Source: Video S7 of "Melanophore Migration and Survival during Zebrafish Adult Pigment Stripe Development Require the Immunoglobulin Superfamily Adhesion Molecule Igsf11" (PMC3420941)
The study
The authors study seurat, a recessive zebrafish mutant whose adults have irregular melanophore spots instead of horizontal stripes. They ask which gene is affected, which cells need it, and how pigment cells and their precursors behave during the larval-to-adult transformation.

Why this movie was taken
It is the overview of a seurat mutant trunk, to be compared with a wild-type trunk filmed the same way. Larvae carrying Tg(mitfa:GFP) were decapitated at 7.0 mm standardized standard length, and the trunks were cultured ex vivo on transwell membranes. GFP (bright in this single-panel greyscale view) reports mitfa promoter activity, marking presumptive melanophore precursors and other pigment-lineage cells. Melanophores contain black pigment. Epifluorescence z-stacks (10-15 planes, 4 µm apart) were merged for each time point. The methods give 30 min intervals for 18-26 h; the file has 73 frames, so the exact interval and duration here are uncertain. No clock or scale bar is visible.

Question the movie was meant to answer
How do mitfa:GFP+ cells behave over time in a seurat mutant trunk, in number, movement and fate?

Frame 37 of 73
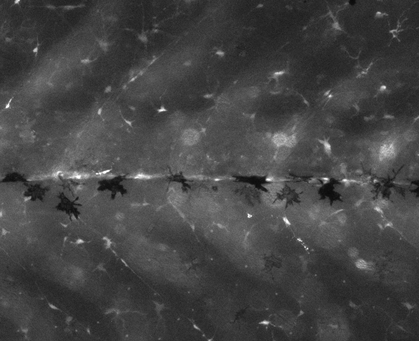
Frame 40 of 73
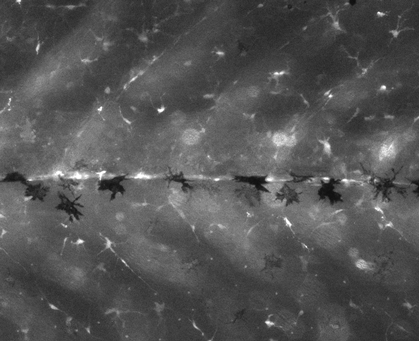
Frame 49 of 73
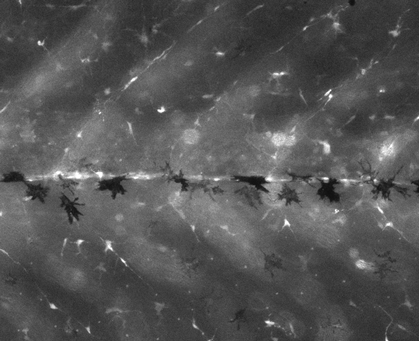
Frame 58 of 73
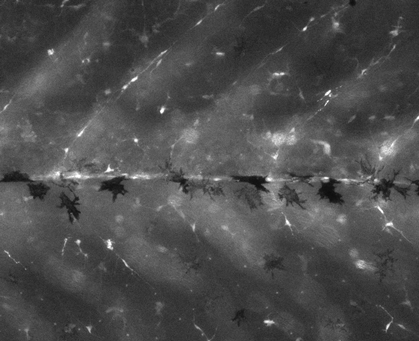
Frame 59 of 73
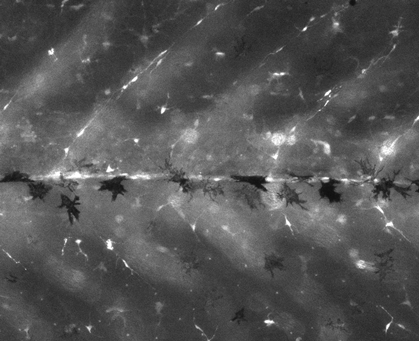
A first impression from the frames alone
Mitfa:GFP+ cells line up on segmental tracts dorsally but much less ventrally. The frames show dorsal precursors going from mostly scattered to strung in rows on several parallel tracts, one per segment. The ventral oblique paths hold only a few cells and lose several of them. In wild type, precursors use nerves and vertical myosepta, so a guided route is established knowledge. The dorsal bias is unexplained, as is the late filling while scattered cells are lost. One inference is that seurat cells are held on the tract and fail to exit into the skin; another is that tract cells survive better. Slow focal or tissue-tilt change could produce the same asymmetry.

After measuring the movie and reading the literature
Pigment precursors line up along dorsal muscle boundaries
In one cultured trunk from a zebrafish pigment mutant, glowing pigment-cell precursors became lined up on four of five slanted tracts in the back, while the five tracts below the midline changed in mixed ways with no overall gain by the end.

Two decisive tests could not be run: depth tracking, because the movie is a merged stack, and tract identity, because no nerve or myoseptum is labelled. There is one seurat trunk, and the wild-type movie shows another depth without clear chevron tracts.

Adult zebrafish pigment cells come largely from precursors kept along peripheral nerves; at metamorphosis some leave the muscle along vertical myosepta (Budi et al.). The first reader saw mitfa:GFP+ cells strung in rows on dorsal oblique tracts of a seurat trunk, and much less below the midline.

The rows are real. Four of five traced dorsal tracts fill; D0 loses signal. Dorsal on-tract spots rise from about 12 to 31, while off-tract spots start and end near 42; sideways-shifted masks show no such rise. An orientation filter without traced paths agrees: dorsal line energy grows from 11 to 47. Drift and splices are excluded.

The ventral half is mixed, not empty. It starts denser per length (2.2 against 1.5 spots per 100 px). Two of five ventral tracts fill and then empty, one only declines, one is near flat and one rises slightly. Dying cells are visible on three ventral tracts, but also on dorsal D3. Counting linked spots, 28 of 56 dorsal and 14 of 32 ventral tracks end before the finish, so ventral tracts do not lose a larger share. The difference lies in gain: 42 new dorsal spots against 17 ventral, or 5.4 against 3.1 per 100 px. This counts against better survival on dorsal tracts.

How do dorsal spots arrive? Of 23 gains still present at the end, 14 appear in place and apart from neighbours; nine do not meet that test, and the linking rule favours in-place calls. Emergence from deeper muscle would look like this. So would a depth shift or rising GFP. Focus evidence is mixed: dorsal spots begin blurrier and on-tract ones sharpen, while off-tract ones hardly change. I put focus as main cause at 0.25.

Retention through loss of Igsf11 remains untested. One dorsal cell extends a process off its row and one ventral cell turns off its line, and half the dorsal tracks end. Igsf11 marks embryonic myosepta both dorsally and ventrally (Fig S4A), offering no reason for a dorsal bias.

Figure 8 and the text report velocity and death, not alignment. I commit to ordinary myoseptum-associated emergence at about 0.5: a known behaviour, seen here in one mutant trunk with an unexplained late dorsal excess.

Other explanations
1. Slow focus, tilt or tissue flattening exposes dorsal tracts already filled (about 0.25 as main cause; contribution likely). For: dorsal spots start blurrier than ventral (0.58 vs 0.65-0.68) and on-tract ones sharpen to 0.65; a dorsal muscle patch sharpens by frames 25-36 and one off-tract dorsal cell sharpens 0.26->0.33. Against: dorsal off-tract spots change little (0.58->0.605) and do not rise in number; onsets run over frames 14-65; some cells slide and change shape. Raw stacks would decide.
2. Retention: seurat cells fail to exit the tract (about 0.1). For: slower seurat cells (Fig 8B). Against: no matched wild-type field; one D2 cell extends a process off the tract and one V1 cell turns off its line, two cases only; 28 of 56 dorsal tracks end, so cells are not simply stored.
3. GFP rise in resident nerve-associated cells, perhaps provoked by the explant (about 0.1). For: in-place brightening with integrated signal rising, 0->5.7 at (67,151) and 0.9->7.0 at (85,128). No test available.
4. Better survival on dorsal tracts (about 0.05). Against: track loss is similar, 28 of 56 dorsal and 14 of 32 ventral; fragmentation is seen on D3.

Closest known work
Nearest: PMC3098192 (Budi et al. 2011, opened by passages). Same: ex vivo Tg(mitfa:GFP) trunks of overlapping stage; cells emerge from the myotome along vertical myosepta, move along and leave nerves. Differs: wild type and other mutants, not seurat; dorsal and ventral myotome not separated, and progressive filling of segmental tracts not described, in the passages read. Left as new: the seurat case and the late dorsal excess, in one trunk.
PMC3098193 (commentary, opened): nerves as a niche or route; no seurat, no dorsal/ventral comparison.
PMC6392274 (opened by passages): ventral pigment progenitors near spinal nerve projections in parade larvae; another mutant and stage.
PMC3420941 (source, opened by passages): same movie, pattern not reported.

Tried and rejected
Drift, splices, frame-brightness jitter: rejected or normalised. Chance alignment or circular tracing: shifted masks and path-free filter speak against it. Shorter ventral traced length: corrected per 100 px; ventral starts denser. My earlier wording that ventral tracts as a group fill and then lose cells: withdrawn, only V0 and V1 of 5 do. My earlier claim that extra ventral loss makes the asymmetry: withdrawn, ended tracks are 28 of 56 dorsal and 14 of 32 ventral. "Most gains in place": narrowed to 14 of 23 kept dorsal gains. Focus or tilt: weakened, not excluded. Wild-type comparison: inconclusive. Searches returned no report of a dorsal/ventral tract asymmetry.

